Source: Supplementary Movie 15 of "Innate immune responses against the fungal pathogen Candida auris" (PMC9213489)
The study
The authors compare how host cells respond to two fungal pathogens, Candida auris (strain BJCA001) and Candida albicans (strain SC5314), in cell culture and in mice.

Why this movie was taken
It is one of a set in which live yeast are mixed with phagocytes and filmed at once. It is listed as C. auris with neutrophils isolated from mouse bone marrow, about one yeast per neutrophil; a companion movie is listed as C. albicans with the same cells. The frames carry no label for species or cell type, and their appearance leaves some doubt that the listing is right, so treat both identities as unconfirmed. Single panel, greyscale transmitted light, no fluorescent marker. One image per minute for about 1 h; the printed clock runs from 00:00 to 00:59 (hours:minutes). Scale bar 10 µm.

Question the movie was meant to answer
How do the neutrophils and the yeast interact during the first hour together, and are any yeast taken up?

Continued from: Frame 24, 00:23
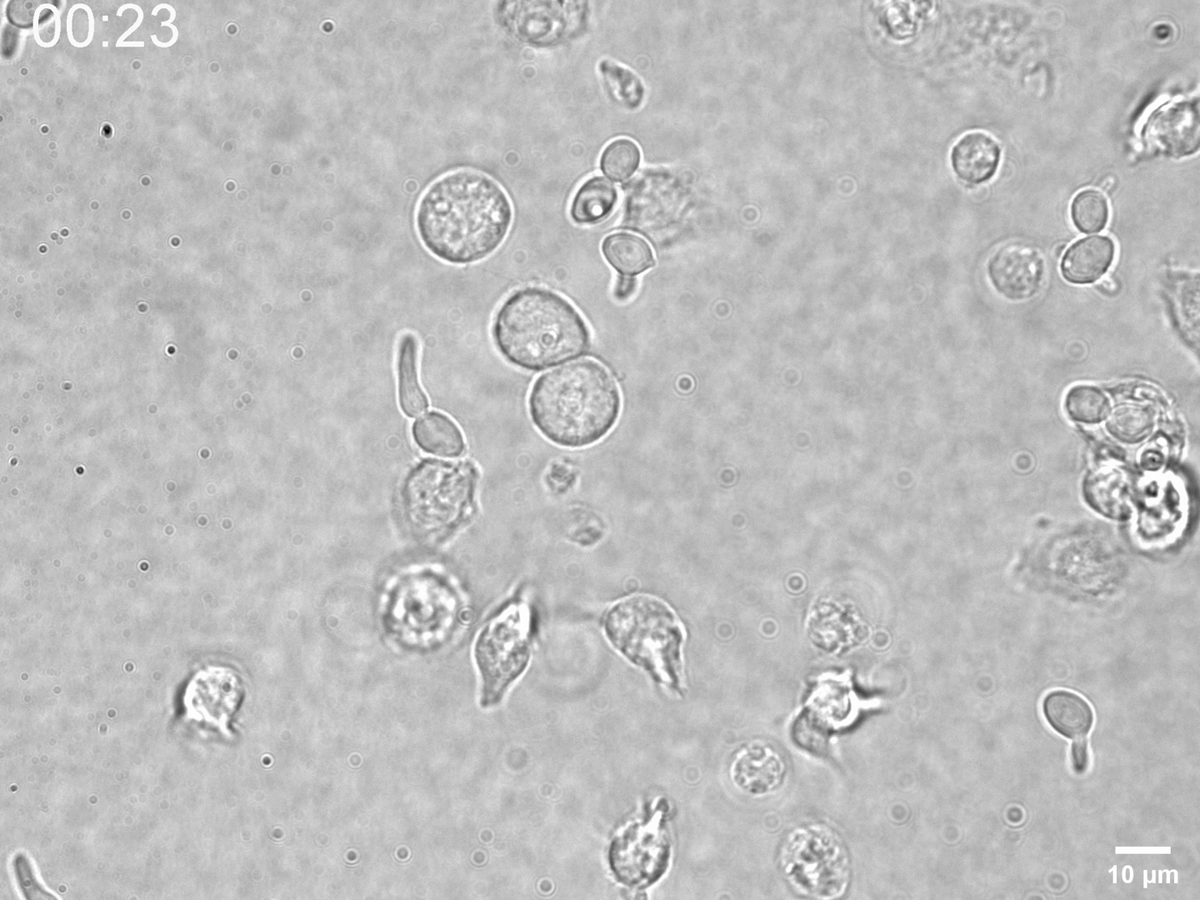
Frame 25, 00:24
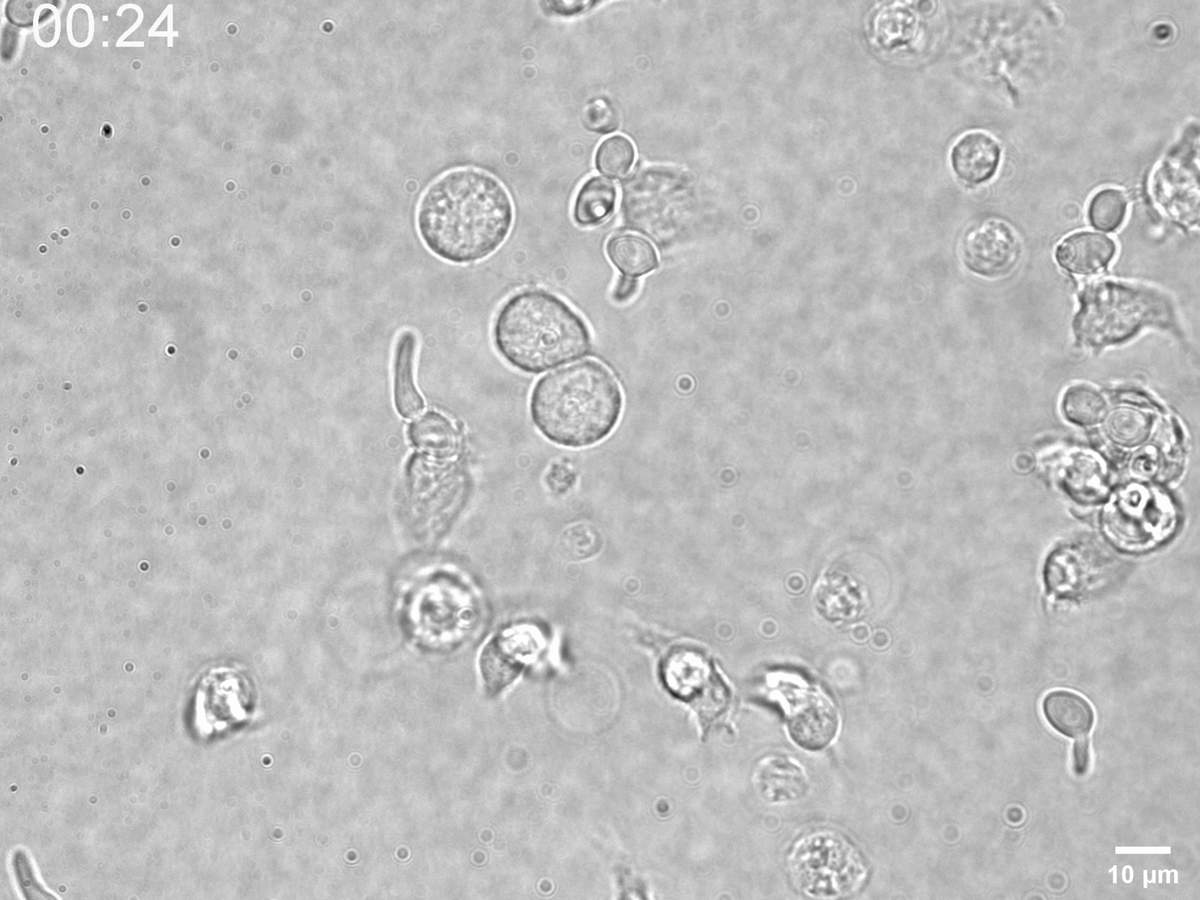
The phagocyte gripping the long-tubed yeast has probably begun to engulf it. Within a minute, its flat contact narrows along the yeast's axis and its margin advances over the lower part of the mother cell, with curved folds now crossing the mother's outline. I see no sealed cup, and the tube, still about 15 µm, remains outside. This weakens my 00:23 idea that receptor engagement was too weak: adhesion more likely preceded a delayed, actin-driven advance from the mother end. Overlap without wrapping remains possible.

Another phagocyte crawls in and spreads a broad front against the lower yeast of the right-hand pair, while a second draws close to the upper yeast. The pair tilts as they arrive, probably pushed or tugged. Local guidance is possible, but unproven.

The chain's end yeast still protrudes, so that uptake stays incomplete. One attached phagocyte rounds up while its neighbour ruffles outward. The phagocyte beside the upper yeast stays spread without capturing them.

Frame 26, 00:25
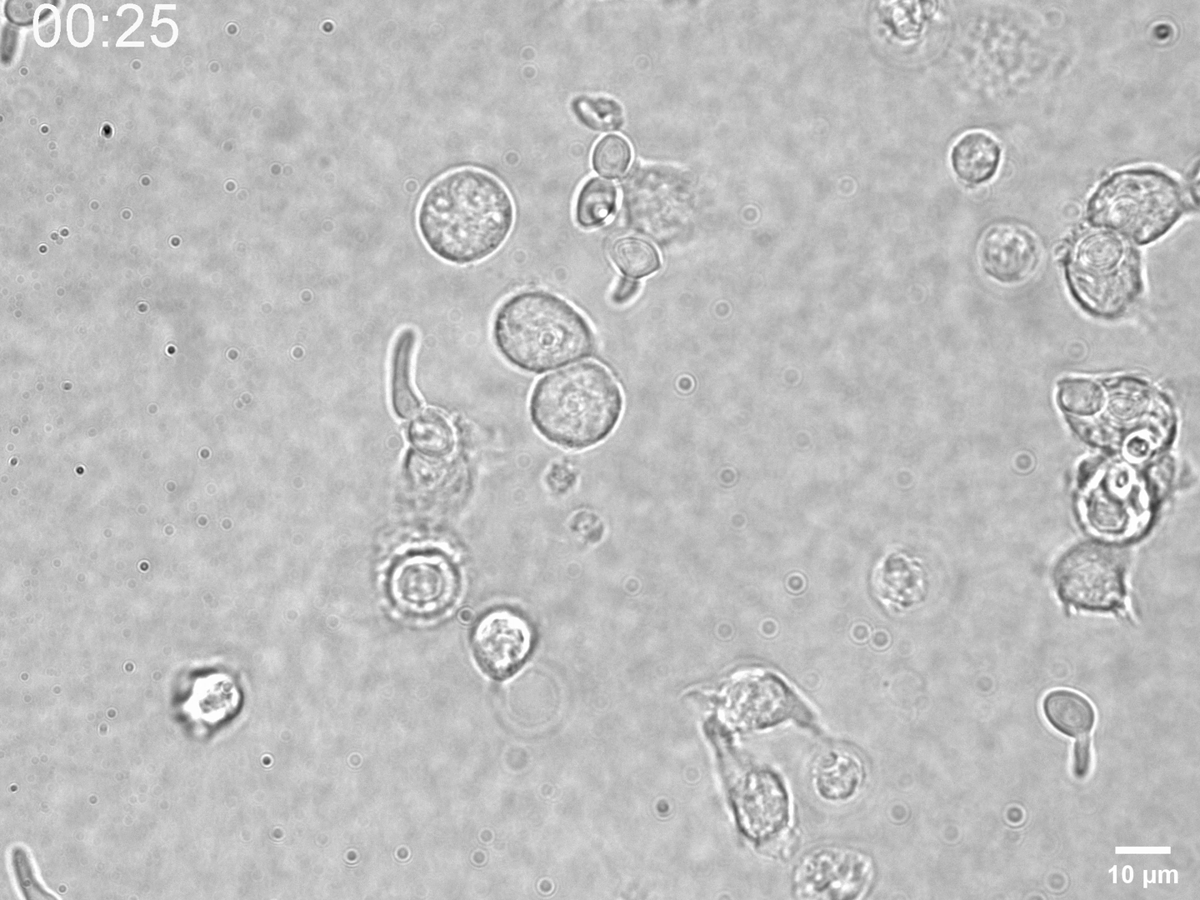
Uptake has advanced abruptly at the right-hand yeast pair. Within a minute, the phagocyte below it moves up and becomes compact around the lower yeast, whose oval outline now lies inside the host cell's margin. The second phagocyte covers the upper yeast's former position, and that yeast no longer has a free outline. Each cell has probably taken one yeast, possibly tugging the pair apart, though overlap is not excluded. The knob left at the lower host's edge matches a small body that has sat beside this pair since 00:01; the lower yeast's germ tube emerged from its far side, so the knob is probably not fungus still outside. Fast actin-driven advance around short targets would fit.

At the chain, the phagocyte's margin now appears to extend around the end yeast, so the stall I described was probably delay rather than failure.

The phagocyte on the long-tubed yeast has drawn its body up against the mother and spread a thin veil beside it, but the tube remains outside.

Elsewhere, two phagocytes without visible yeast flatten, linked by a drawn-out process, so spreading does not require capture.

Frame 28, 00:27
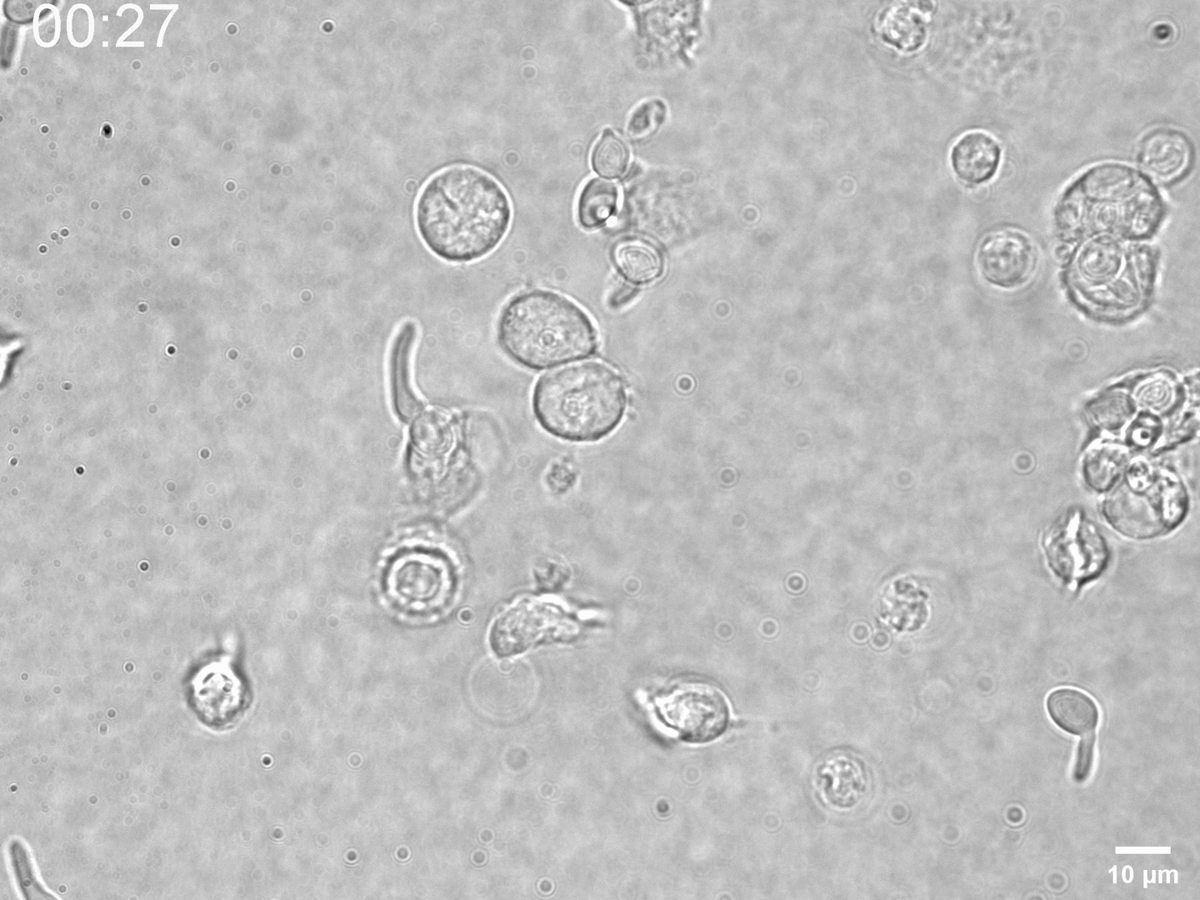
The two phagocytes at the right-hand yeast pair now look loaded rather than merely overlapping. Oval outlines persist beside their junction and travel with them, first clear in the upper cell at 00:26. By 00:27 both hosts have broadened to nearly 20 µm, which supports one yeast each, probably with membrane and cortex rearranging around the bulky cargo. Narrow lines inside the lower cell could be a swallowed germ tube or membrane folds; the small knob still sits at the edge.

At the chain, phagocytes shift around several retained outlines, but closure around the end yeast is not clear. Their lower neighbour pulls away at 00:26 with a thin process, then folds, so joining the group is reversible.

The long-tubed yeast remains only partly covered: the host's veil spreads wider while the tube, now about 17 µm, stays outside. Elsewhere the linked phagocytes separate, one crawling out of view, and another elongates and ruffles without capturing a yeast.

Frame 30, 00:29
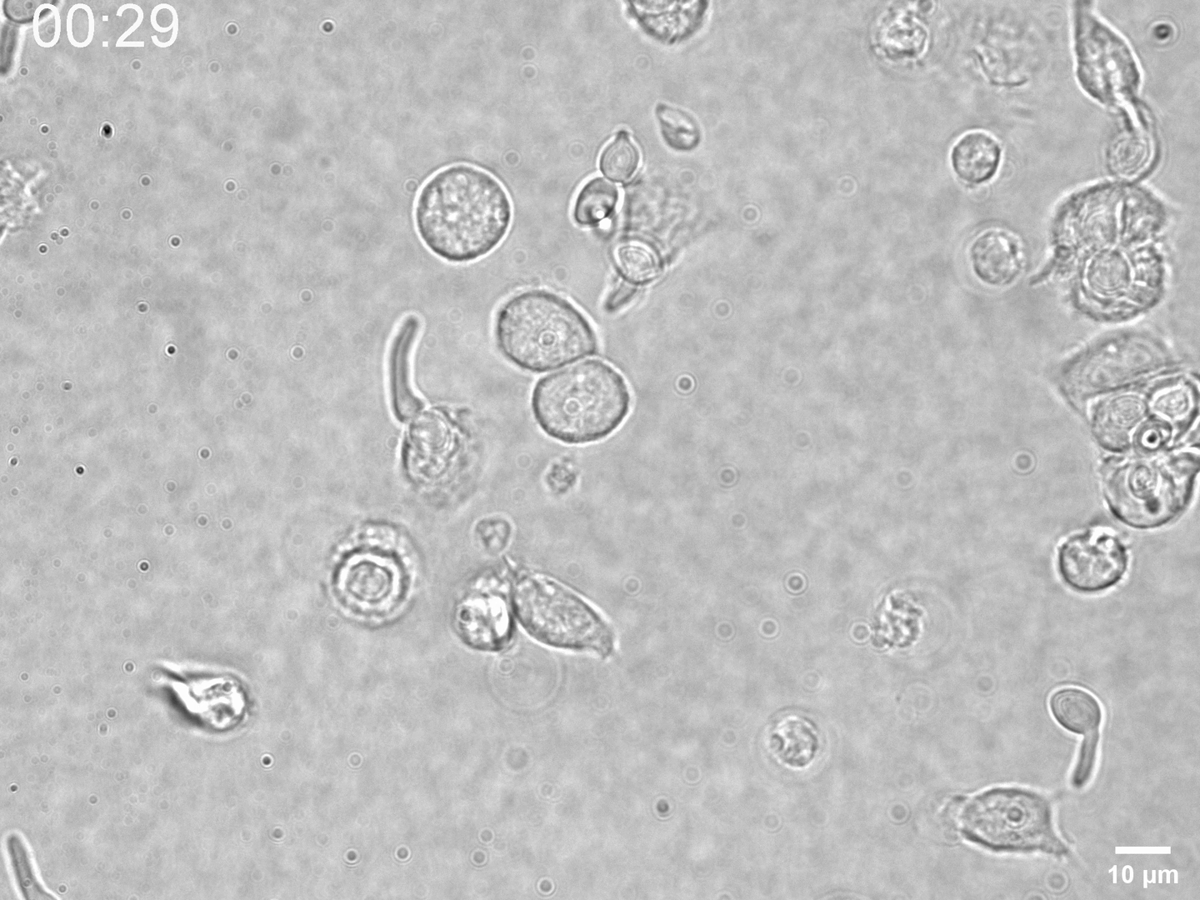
Capture holds where it has begun, while unloaded phagocytes keep searching. The host on the long-tubed yeast draws in its wide veil and becomes compact around the mother by 00:29, as if actomyosin were tightening its grip. The tube stays outside at about 18 µm, so a sealed phagosome around the whole fungus is still not possible.

At the chain, the end yeast still has a free edge at 00:28, but by 00:29 a host margin runs outside it, so membrane has probably advanced past the last exposed cell. Another phagocyte spreads a broad sheet over this group, while its lower neighbour rounds up beside it. At the right-hand pair, yeast-like outlines persist near the junction, supporting retained cargo, and a thin ruffled process extends beside the knob.

Migration remains fast: one cell elongates and crawls into contact with another phagocyte, showing that encounters need no visible yeast. Another moves roughly 20 µm in a minute, passing close to the lone germ-tubed yeast without capturing it. A third arrives above the pair and extends a narrow process around a rounded body whose identity is unclear.

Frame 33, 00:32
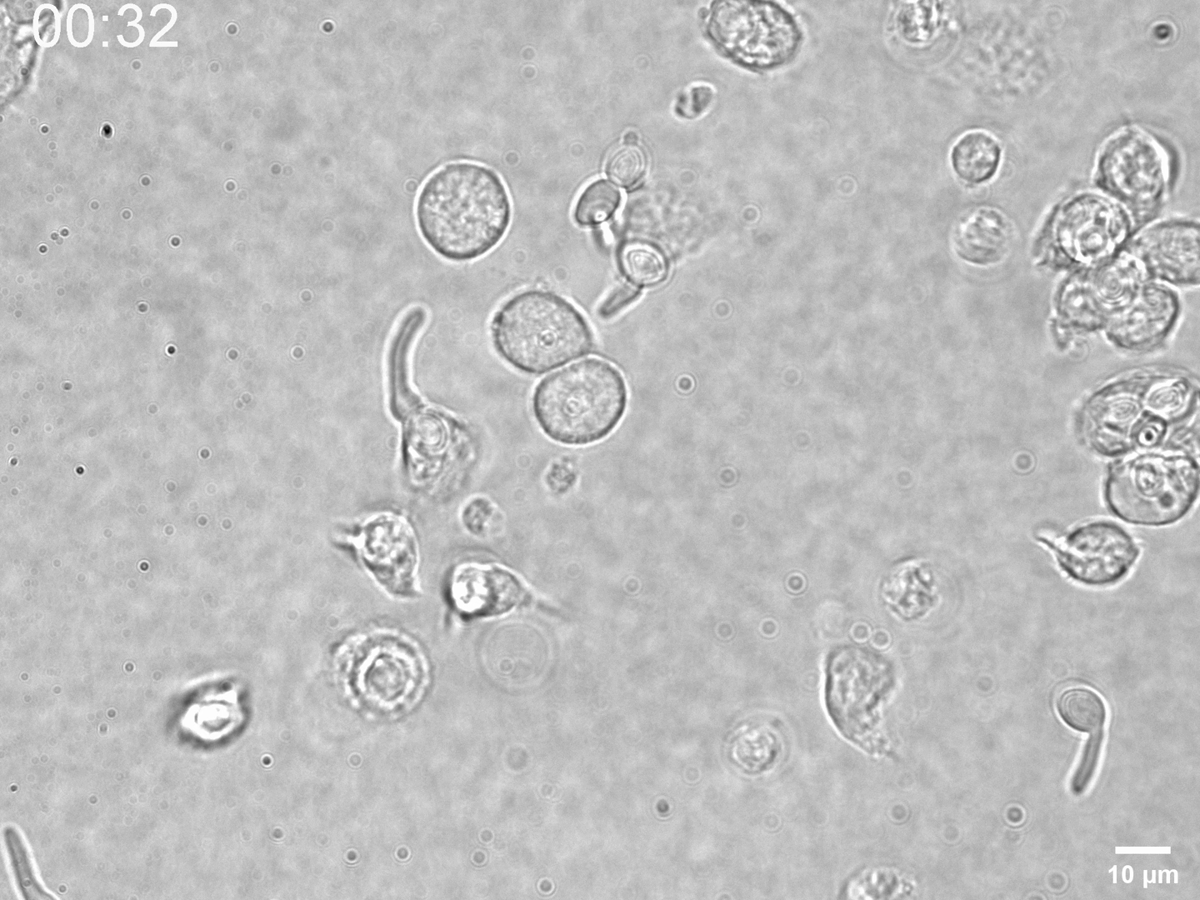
Phagocytes are gathering around hosts that already hold yeast, and the yeast chain now looks engulfed. Its end yeast, last seen outside at 00:28, lies within a rounded host margin by 00:31 and stays there at 00:32, beside other retained outlines. So this capture was slow rather than stalled, though transmitted light cannot show whether the phagosome is sealed.

The cell that had spread over the chain group slides off by 00:30 and joins the right-hand pair's hosts by 00:31, as another enters beside them. Two hosts thus become a cluster of about five, with yeast-like outlines still inside. Swarming signals such as LTB4 would fit this better than at 00:20, but adhesion after chance meetings remains possible.

The phagocyte above loses its narrow neck and draws the unidentified rounded body into one compact outline by 00:32. A granular round cell sat there from 00:26 to 00:28, so the body may be that cell or the crawler's own front; ingestion of a yeast is not shown.

Elsewhere, the two touching phagocytes part and crawl with trailing tails, one briefly contacting a rounded cell. The cell near the lone germ-tubed yeast crawls away at roughly 15 µm per minute, ignoring close prey.

The long tube, still outside its host, reaches about 20 µm, so partial engulfment has not stopped growth.

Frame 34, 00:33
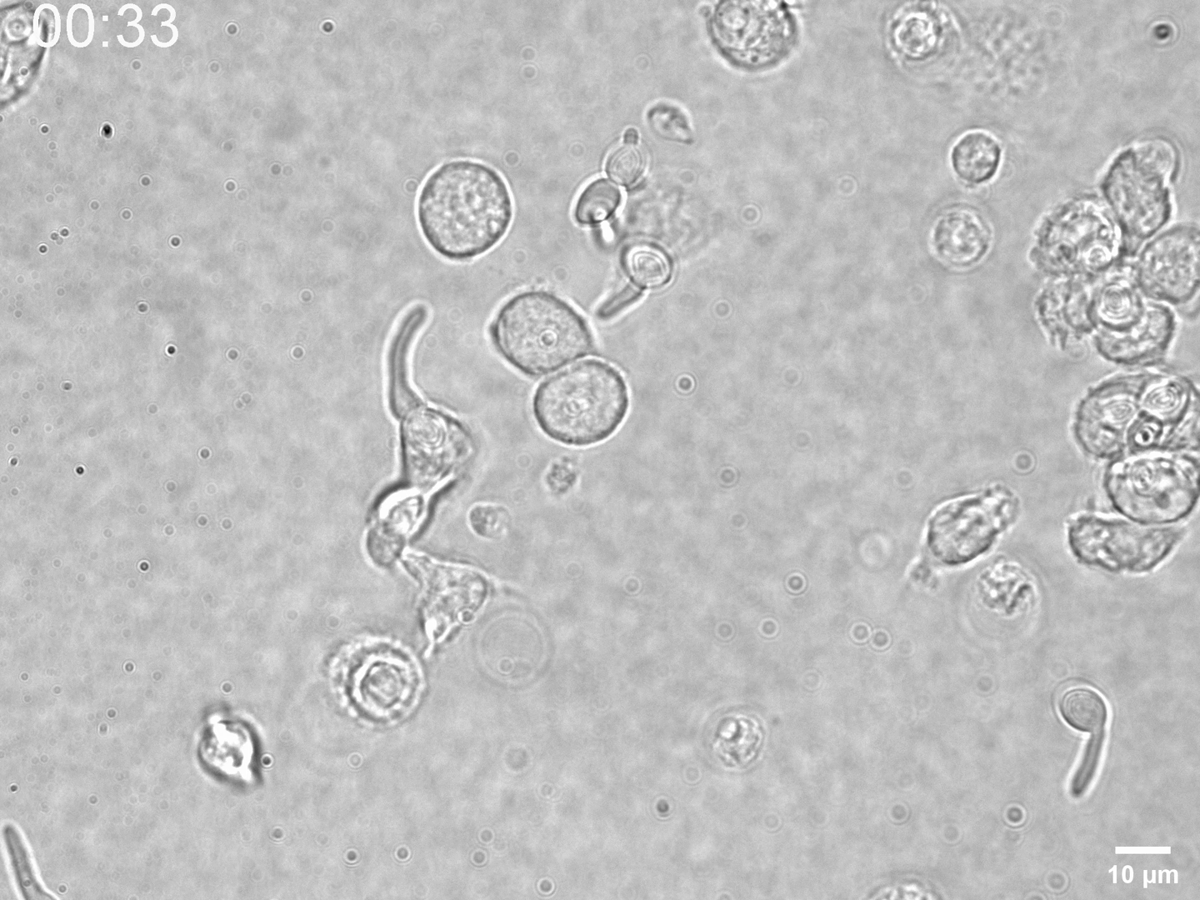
A second phagocyte has now joined the host on the long-tubed yeast. One of the two crawlers that had just parted draws in its side process, stretches toward the host and attaches to its rear by 00:33. The other flattens from a bright, tailed body into a thin triangle and extends a process to the first, giving a file of three linked cells. Contact is visible only between host cells, not with the fungus. Signals from a host that cannot close around its prey could recruit them, but these two had met earlier without yeast, so chance adhesion remains possible. The tube stays outside at about 20 µm.

A crawler near the lone germ-tubed yeast has probably moved over 30 µm toward the host clusters, trailing a small tail, the fastest step so far. A rounded cell beside its path shifts about 17 µm while nearby debris stays still, perhaps pushed or towed. The chain group's lower neighbour loses its thin process and flattens against the group again.

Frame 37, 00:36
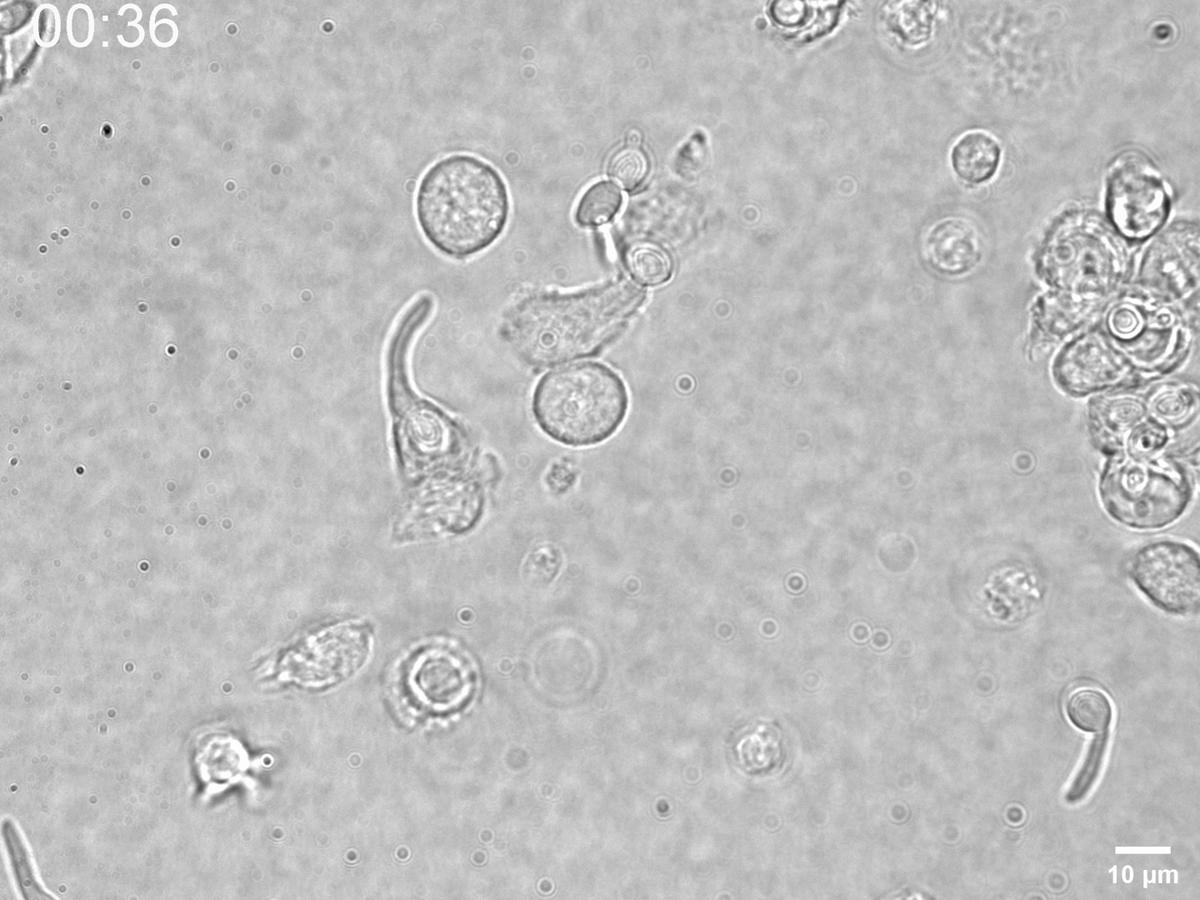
A large, previously rounded phagocyte has engaged a germ-tubed yeast, so these big cells are not merely quiet bystanders. The yeast's tube already points at its margin at 00:33. The cell begins to deform there by 00:35, then within a minute flattens into a wedge about 27 µm long that reaches the mother yeast and covers the tube's path. Contact with the tube tip probably triggered local receptor signalling and actin-driven spreading. Engulfment from the tip is possible, but the cell could simply lie over or under the tube.

In the file of three, the first joiner flattens against the long-tubed yeast's host, while the second rounds up, then crawls off about 20 µm, so recruitment there is only partly sustained. The long tube remains outside.

The fast crawler has probably wedged between the two host clusters by 00:34 and compacts there, effectively joining them. The chain group's lower neighbour thins, detaches and rounds up again.

